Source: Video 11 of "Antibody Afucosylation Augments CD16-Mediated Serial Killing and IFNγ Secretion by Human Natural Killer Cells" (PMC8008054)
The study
The authors film human primary natural killer (NK) cells with antibody-coated B cell targets, and compare an anti-CD20 antibody with its afucosylated form (anti-CD20-AF). They also test TAPI-0, an inhibitor of ADAM17, the protease that cleaves the Fc receptor CD16 from the NK cell surface.

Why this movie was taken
It is the condition without TAPI-0, paired with a movie made with the inhibitor. Targets are 721.221 cells; the video caption says they are coated with anti-CD20, whereas the text describes this experiment with anti-CD20-AF, so the antibody is uncertain. NK cells (Calcein Red-Orange) are shown in blue, targets (Calcein Green) in green, and the dead-cell dye To-Pro-3 in red, over grey brightfield. Cells are in fibronectin-coated microwells, one NK cell to three targets, on a confocal microscope. Single panel, no scale bar. The paper gives one image every 3 min; the printed clock runs from 00:00 to 00:19 over 20 frames, so it may count frames, and real time is uncertain.

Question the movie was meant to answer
Without the inhibitor, what happens to the target and to the contact between it and the NK cell over time?

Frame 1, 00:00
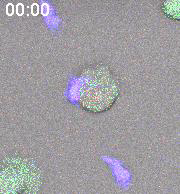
An NK cell is already locked onto an antibody-coated B cell, with its body flattened against one flank of the rounded target in a broad contact, probably an immunological synapse. From other work, CD16 on the NK cell binds the Fc part of anti-CD20, and this engagement triggers actin remodelling, adhesion through LFA-1, and polarised release of perforin and granzymes. Perforin opens the target membrane and granzymes start its death. The same activation switches on ADAM17, which clips CD16 from the NK surface. Because ADAM17 is uninhibited here, the experiment asks whether the target dies and whether the contact then loosens or persists.

The hit may already be under way. The engaged target holds less Calcein Green than the two unengaged targets at the field edges, and faint, scattered To-Pro-3 signal lies within its body. Both would fit a membrane beginning to leak, though uneven dye loading and the noisy signal leave that unsettled. A bulge on the target's far upper side could be a bleb or a second cell. The NK cell retains its Calcein Red-Orange, so its own membrane appears intact. Two other NK cells, apparently unattached, are elongated, a shape typical of crawling lymphocytes, in contrast to the compact, engaged one.

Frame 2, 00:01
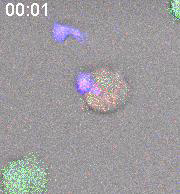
The target's membrane is now failing. To-Pro-3, which intact cells exclude, has spread through much of its body as its Calcein Green fades further. The two unengaged targets stay bright, so bleaching is an unlikely cause. Dye entry with loss of cytosolic calcein strengthens the earlier suspicion of a lethal hit, probably through perforin pores. The target also looks slightly broader, and the notch beside its bulge has smoothed out. That could be swelling as water and ions enter, though a shift in focus could look similar.

The NK cell remains attached, but its flattened body has rounded up and it now meets the target through a narrower, finger-like extension lying in or over the target's edge. This may be a synapse being remodelled or the first loosening of contact; one frame cannot separate them, nor show CD16 shedding. Its Calcein Red-Orange persists, so the killer appears intact.

Of the unattached NK cells, one has bent into an arch, consistent with crawling, and the other has left view.

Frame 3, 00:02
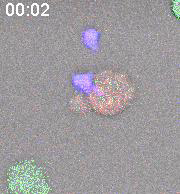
The target is now losing its shape as well as its barrier. A large, pale bleb bulges from its flank just beside the NK contact, where only a small fleck of material showed before. It carries To-Pro-3 signal and little Calcein Green, so it probably formed as membrane detached from the failing cortex and filled with leaked-through cytoplasm. Blebbing fits either granzyme-driven apoptosis or perforin lysis, and does not tell them apart. To-Pro-3 is more even across the main body while calcein fades further; the unengaged targets stay bright, which still argues against bleaching.

The NK cell has not let go. Its body has broadened and become angular, but the same narrow extension still reaches into or over the target's edge. Its persistence weakens the idea of imminent detachment: the contact is outlasting the membrane damage, at least so far.

The unattached NK cell has shortened from its arch and moved closer, consistent with crawling; whether it is heading for this target is unclear.

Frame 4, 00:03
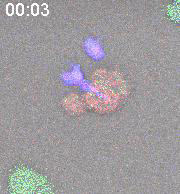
The NK cell now seems to be trying to leave, but its contact is holding it back. Its body has moved away from the dying target and put out two blunt lobes on its far side, like the leading edge of a crawling lymphocyte. The earlier short extension has drawn out into a long, thin tether that still runs deep into or over the target. Probably actin-driven protrusion pulls the body forward while receptors still bound to antibody and integrins anchor the rear. CD16 shedding would be expected to weaken such an anchor, but the movie does not show it. This revises my last note: detachment may have begun, though it is incomplete.

The target and its bleb have shifted slightly toward the NK cell, perhaps towed, though an unengaged target also moved. To-Pro-3 is stronger in both body and bleb, and the target's outline has become lobed and notched, so its collapse continues.

The unattached NK cell, now oval, has crawled closer without touching.

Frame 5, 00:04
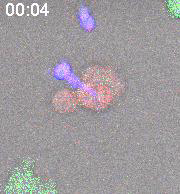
The NK cell is still pulling away without breaking free, and it now appears to be dragging its dying target along. Its body, the tether and the target with its bleb have all shifted the same way, farther than the small displacement of the unengaged targets, so the link probably bears load. The tether has thickened rather than thinned toward rupture, and its tip still lies in or over the target. The two leading lobes have drawn back into a rounded body, perhaps as cytoplasm flowed into the tether. Enough receptor or integrin bonds probably remain to hold it; whether CD16 is being shed cannot be seen.

In the target, To-Pro-3 looks strongest near the tether tip, beside paler cytoplasm almost empty of calcein. That could be DNA in the exposed nucleus, but image compression may be setting the straight edges of this patch, so the nuclear reading is only a possibility. The bleb is rounder and smoother.

The other NK cell has crawled quickly away, so its earlier approach was probably not pursuit of this target.

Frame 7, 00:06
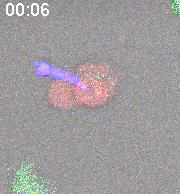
The NK cell is still trying to crawl off its dead or dying target and still cannot break the attachment. Its front has advanced well beyond the target's own displacement, so the cell has been stretched: first the body lengthened into a wedge, then it became a thick rod with a small leading knob, and its narrow tail still overlaps the target. The target and bleb have also moved toward the NK cell. One unengaged target stayed almost in place, and the other, only partly in view, followed no matching course, so towing is likely, though these are poor references. Probably actin-driven traction at the front is working against a rear anchor of remaining receptor and integrin bonds. If ADAM17 is clipping CD16, that has not yet released the cell.

In the target, To-Pro-3 has strengthened in the bleb and far lobe, with only specks of calcein left, so the barrier is lost throughout. The compact To-Pro-3 region is now less distinct, which leaves its reading as the nucleus weak; the dye may also be binding RNA or dispersed DNA.

The other NK cell has now left the field without touching the target.

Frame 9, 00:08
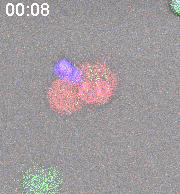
The NK cell has lost this round of pulling: its front, not its anchor, gave way. The stretched rod shortened first into a wedge and then into a compact oval against the target, with the leading end drawing back much farther than the tail moved. Front adhesions probably slipped while cortical tension and myosin contraction pulled the body toward the rear attachment. The narrow tail over the target has largely shortened away, and the cell now sits in the cleft between target and bleb. That could be a re-broadened contact or only recoil; renewed killing cannot be inferred. If CD16 is being shed, the cell is still not free.

The target stayed nearly in place, so towing has paused. The unengaged targets shift independently of one another, so they give no common drift to compare it with.

The bleb has ballooned and rounded until it nearly matches the main body in width, and To-Pro-3 has strengthened in bleb and body, consistent with continued swelling of a permeable corpse.

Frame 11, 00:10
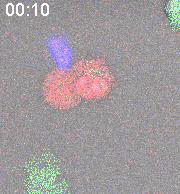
The NK cell is pulling away again, and its hold on the corpse has become much smaller. It first tapered, with a pointed rear still reaching the cleft beside the main target body. It then lengthened and swung so that only its blunt rear end touches the bleb's edge near the cleft. The tail that once lay over the target is no longer visible, so the bonds to the main body have probably broken or slid onto the bleb, whose membrane may also carry antibody. Loss of CD16 by ADAM17 could weaken such bonds, but so could integrin release, and neither is visible here. Recoil now seems a better reading of the previous compact shape than a renewed synapse.

Target and bleb shifted toward the NK cell. The two free targets each moved on a different course, so no shared drift explains this and towing may have resumed, though their partial views keep it unproven.

To-Pro-3 now picks out a compact part of the target body, which strengthens the nuclear reading, although the bleb is almost as bright. The bleb shows little further growth.

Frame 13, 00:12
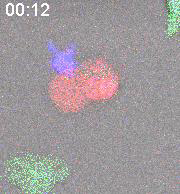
The NK cell's second attempt to leave has stalled, and its hold on the corpse has widened again instead of failing. The rod first shortened into a block overlapping the bleb. It then drew into a compact body seated against the bleb and the cleft, with two thin horns on its free side. One horn's tip lies close to where the front had been, so these are probably retraction fibres at surviving front adhesions while the cortex contracted between them; new split protrusions are also possible. The smaller contact I described last time was therefore not a step straight to release. Repeated stretch and recoil suggests a persistent rear anchor; any CD16 shedding has not freed the cell, but renewed killing is not shown.

The corpse changes little: To-Pro-3 stays concentrated in the compact region, probably nuclear, and the bleb keeps its size. One free target has spread and reshaped while holding calcein and excluding To-Pro-3, so it appears alive.

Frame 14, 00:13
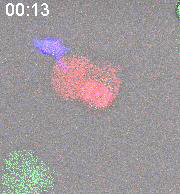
The NK cell has begun a third pull away from the corpse, and its hold has narrowed again to a thin tether. Its body has moved off the corpse, past the place where one horn stood, with a blunt front ahead. That horn was therefore probably a live protrusion or a front adhesion the cell then used, more than the passive retraction fibre I favoured. The other horn may persist as a small side spike.

The tether's tip lies in or over the bleb, away from the cleft, so the remaining anchor is probably on bleb membrane. The corpse has also turned: the bleb swung toward the NK cell while the compact To-Pro-3 region swung the opposite way. Simple drift would not rotate it, so an off-centre pull through the tether is likely, though free tumbling is possible. CD16 shedding, if it is occurring, has still not freed the cell.

To-Pro-3 stays concentrated in that region, and the free target still in clear view retains calcein.

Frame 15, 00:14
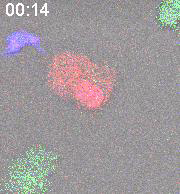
The NK cell appears to have broken free. Its body has crawled well clear of the corpse, and the tether that lay over the bleb has pulled in to a short tail, leaving a visible gap. The cell is now arched, with its leading end spread away from the corpse and the tail still trailing toward it, as expected when a crawling lymphocyte's rear anchor fails and the front carries on. After three pulls, the remaining bonds were probably too few to hold. ADAM17 clipping of CD16 would fit, but integrin release, lost antigen or tearing of the fragile bleb membrane could do the same. A membrane strand too thin to detect might still link them.

The corpse did not visibly recoil or turn back; it moved slightly toward the NK cell, perhaps dragged by a last pull before the tether gave. The free targets moved in opposite directions along this line, so shared drift is not a clear explanation. Its compact To-Pro-3 region persists while the bleb looks slightly paler, from leakage or focus. Both free targets retain calcein, and the NK cell keeps its dye, so it leaves apparently intact.

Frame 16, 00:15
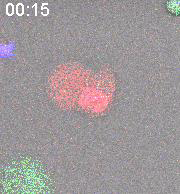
The NK cell has now completed its release and is crawling away from the corpse at speed. Only its rear part remains in view, still holding Calcein Red-Orange. The short tail that trailed toward the corpse has gone, probably pulled into the body as the rear contracted. The wide gap that has opened makes the undetectable strand I allowed for much less likely. Such quick travel suggests that its motility machinery was working throughout and that the rear anchor had been limiting it. This fits a loss of CD16 bonds through active ADAM17, but CD16 is not imaged, so integrin release or membrane tearing remains possible.

The corpse has shifted away from the NK cell and turned slightly, with a deeper cleft beside a rounder bleb. That could be relaxation after the pull ended, but one free target moved the same way and the other the opposite way, so drift is as likely. To-Pro-3 remains concentrated in the compact, probably nuclear region, while both free targets retain calcein.

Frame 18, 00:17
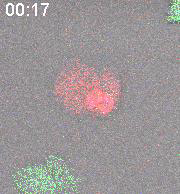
The NK cell has left the field and has not returned, so the conjugate has ended in a killed target and a completed separation. In other work, CD16 shedding helps NK cells detach from lysed targets and engage more of them (PMC6122987). This movie supports the detachment, but it shows neither the shedding nor a second kill by this cell.

The corpse remains permeable and inert. To-Pro-3 holds its strength in the compact, probably nuclear region, but has dropped by about a fifth in the still-attached bleb. Bleaching should dim both, so the bleb is probably losing dye-binding contents such as RNA through its leaky membrane, though a change of focus could contribute. With no NK cell holding it, the corpse barely moves at first and then slides on a different course from its shift after release, which does not look like elastic relaxation. The nearest free target moves the same way but several times farther, so simple shared drift is not shown either.

That free target first becomes indented, then broadens with a blunt lobe, while retaining calcein and excluding To-Pro-3. This looks like active cortical remodelling in a living B cell, in contrast to the corpse.

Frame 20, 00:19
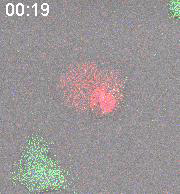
The killing sequence has ended, leaving a permeable corpse with no NK cell in view. The release therefore holds to the end of the movie: without the inhibitor, the target died first and the contact broke later, after repeated pulls. In the paired TAPI-0 movie the NK cell instead stays against its dead target to the end and itself takes up To-Pro-3 there. That contrast fits a role for active ADAM17, but one conjugate in each condition cannot establish it.

In the corpse, To-Pro-3 keeps draining from the bleb while the compact region stays bright. The cleft between bleb and main body has grown shallower, perhaps as the unsupported membrane relaxes, though rotation could look the same. The compact region goes from rounded to narrower and notched, which may be a dead nucleus deforming or simply a tilted view.

The nearest free target has moved farther into the field and drawn out into a triangle with a narrow tip, still holding calcein and excluding To-Pro-3, so it remains alive and is probably remodelling its cortex. The corpse instead shifts one way and back, which argues against shared drift; local jostling is more likely.

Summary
NK cells recognise antibody-coated B cells when CD16 binds the antibody's Fc part. From other work, this triggers adhesion and release of perforin and granzymes, while activated ADAM17 clips CD16. Here an NK cell is already engaged at 00:00 with a target that holds less Calcein Green than its free neighbours. To-Pro-3 spreads through the target at 00:01, so its membrane has failed, and a large bleb appears at 00:02. The NK cell then tries to leave: at 00:03 its body moves off but a thin tether still overlaps the target. It stretches until about 00:06, recoils by 00:08, pulls again at 00:10 and is compact against the corpse again by 00:12. A third pull at 00:13 swings the corpse round by about 50 degrees and leads to visible separation at 00:14; the NK cell has left view by 00:16. To-Pro-3 stays strong in a compact, probably nuclear region while the bleb fades. The free targets keep calcein. Companion movies from the same study (Videos 1, 2 and 10) print 3 min per frame, so this clock probably counts frames; dye entry would then precede release by roughly 40 min.

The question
Without the inhibitor, the target died and the NK cell later detached. The movie answers this clearly as a description of one conjugate: To-Pro-3 entry and calcein loss show death (00:00 to 00:03), the tether and small contacts show prolonged attachment (00:03 to 00:13), and a visible gap shows release (00:14), which holds through 00:19. It answers the mechanism only partly. In the paired TAPI-0 movie, To-Pro-3 enters the target only after about three hours, and the NK cell stays against it to the end and takes up To-Pro-3 itself. In an earlier study with another B cell line, TAPI-0 cut NK detachment by 67% without changing the fraction of targets killed, and raised NK death in contact (PMC6122987). The contrast fits active ADAM17 removing CD16, but CD16 is not labelled here, integrin release or membrane tearing could do the same, and one conjugate per condition is not a test. The antibody and true time scale remain uncertain, and initial contact was not filmed, so the speed of killing cannot be measured.

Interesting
1. The NK cell stretches and recoils repeatedly before release (00:03 to 00:13), and the corpse turns sharply during the last pull. Detachment may need both traction and weakened bonds. I am confident of the cycles, but not of the cause. Inhibiting myosin or actin after target death, with CD16 and LFA-1 imaged, would test this.

2. The last contact lies over the bleb (00:10, 00:13). The NK cell may end up holding antibody-bearing membrane that is poorly anchored to the cortex, so release could come from torn or lost target membrane instead of receptor cleavage. Confidence is low, because overlap in one plane does not prove attachment. Labelled antibody and target membrane, imaged in 3D, would show whether fragments leave with the NK cell.

3. To-Pro-3 first fills the target diffusely, then stands out in a compact region as the bleb pales (00:03, 00:10, 00:14, 00:19). The bleb loses about half its signal between 00:10 and 00:19, while the compact region brightens until about 00:13 and then holds steady, so bleaching is unlikely. Dye may first bind leaked-through RNA and later nuclear DNA, and bleb contents may escape. I am fairly sure of the pattern, less so of its cause, since focus and rotation contribute. A histone label, an RNA dye and z-stacks would separate these.

